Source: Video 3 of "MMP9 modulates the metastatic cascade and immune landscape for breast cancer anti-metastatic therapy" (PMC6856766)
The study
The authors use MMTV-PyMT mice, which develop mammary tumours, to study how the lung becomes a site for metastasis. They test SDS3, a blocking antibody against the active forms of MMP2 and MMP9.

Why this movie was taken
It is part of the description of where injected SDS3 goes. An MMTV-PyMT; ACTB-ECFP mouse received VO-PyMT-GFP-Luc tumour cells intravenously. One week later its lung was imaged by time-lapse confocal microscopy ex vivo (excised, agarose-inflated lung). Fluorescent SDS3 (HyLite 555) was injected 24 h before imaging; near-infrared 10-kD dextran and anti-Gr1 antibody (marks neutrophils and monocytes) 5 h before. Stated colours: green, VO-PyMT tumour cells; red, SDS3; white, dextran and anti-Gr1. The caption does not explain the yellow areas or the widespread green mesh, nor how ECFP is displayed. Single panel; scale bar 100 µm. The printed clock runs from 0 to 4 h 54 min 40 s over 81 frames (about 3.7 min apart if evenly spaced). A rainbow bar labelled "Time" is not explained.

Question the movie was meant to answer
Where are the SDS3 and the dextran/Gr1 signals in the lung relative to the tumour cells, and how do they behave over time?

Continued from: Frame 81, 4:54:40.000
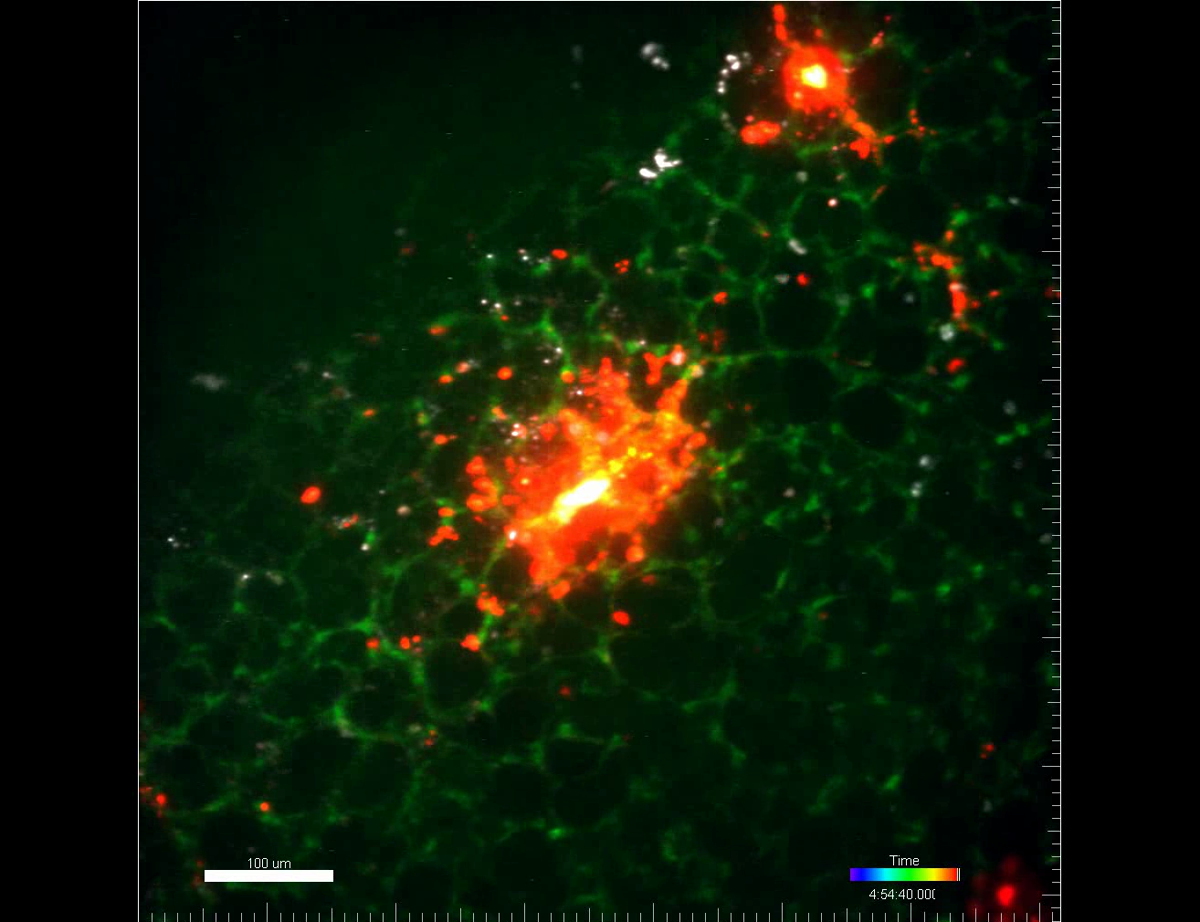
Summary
In this excised lung, seeded with mammary tumour cells a week earlier, SDS3 concentrates around two anchored foci whose GFP-channel cores are probably tumour colonies. Part of the SDS3 is in or on living cells, probably phagocytes, packed around the cores and spread along alveolar septa. These cells first reshaped locally (0 to about 1:17). From about 1:30 some crawled through the septa, alternating bursts and pauses, at apparent speeds of 2-8 µm/min if identities hold. An outward wave (2:09-3:00) partly reversed by 3:26, while rounded SDS3 bodies packed along one flank of the larger focus and stayed there. Crawling continued to 4:54 in no fixed direction. Most dextran/Gr1 bodies stayed in place. The imaged depth tilted slowly until about 2:05, shifted partly back by 2:09 and shifted slightly again at 4:47, so simultaneous appearances at those times are not arrivals.

I revise my reading of no net gathering or spreading. SDS3 area on that flank margin and in the septa beyond it is several-fold larger at 4:54 than at 0:00, although septa on that side are less well in view. Part of the rise accompanies the 2:09 shift, but part follows at steadier depth (septa to about 2:35, margin to about 3:26). Modest net gathering and spreading on one flank are therefore likely, alongside patrolling.

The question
The movie answers this partly. Location is fairly clear: SDS3 overlaps and surrounds both GFP-channel cores, with scattered bodies in the septa. Discrete dextran/Gr1 puncta lie mainly along septa outside the foci and a few touch the larger margin, but both cores also carry signal in the dextran/Gr1 channel from the start, and its area about doubles or more by 4:54. Behaviour is also clear: the cores stay put, many SDS3 bodies move, and most dextran/Gr1 bodies do not. Contacts at the dextran/Gr1 cluster (2:42, 3:26) ended in separation, so the labels there are mostly in different cells; one moving body at the smaller focus did carry both (about 3:00).

The cores are not SDS3 bleed-through, since they remain bright when the same recording is shown without SDS3. Unresolved are whether their dextran/Gr1 signal is real or bleed-through from very bright GFP, whether SDS3 is bound to MMP2/9 or swallowed, and which stationary bodies are dextran-loaded rather than Gr1-positive.

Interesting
1. Fast SDS3 carriers tracked clear of other cells show little dextran/Gr1 signal. They could be macrophages, monocytes with little Gr1, or neutrophils the anti-Gr1 missed. Motility: fairly sure; identity: unsure. Test: Ly6G, F4/80, Siglec-F and CD11c staining or myeloid reporters, with isotype antibody and MMP9-null hosts to separate uptake from binding.

2. SDS3 bodies increase on one flank of the larger focus, both at its margin and in the septa beyond. Labelled cells could be loosening from the colony as flow and oxygen are lost, collecting from nearby tissue, or rising into view. Fairly sure of the increase, unsure of its cause. Test: three-dimensional tracking, and intravital imaging with intact circulation.

3. Dextran/Gr1-channel signal grows inside both cores without blood flow and without visible entry of dextran/Gr1 cells. Leaked dextran could be redistributing into the colony or its phagocytes, or brightening GFP, autofluorescence or dying cells could mimic it. Sure of the increase, unsure of meaning. Test: dextran and anti-Gr1 in separate colours, with unlabelled tumour-bearing lungs as control.

4. A distant septal chain carries SDS3 without a strong GFP-channel core, and persists while reshaping. It could be phagocytes at a cleared or very small colony, or tumour-independent MMP activity or uptake. Fairly sure of the pattern, unsure of meaning. Test: serial sections stained for GFP and MMP9, and tumour-free lungs given SDS3.

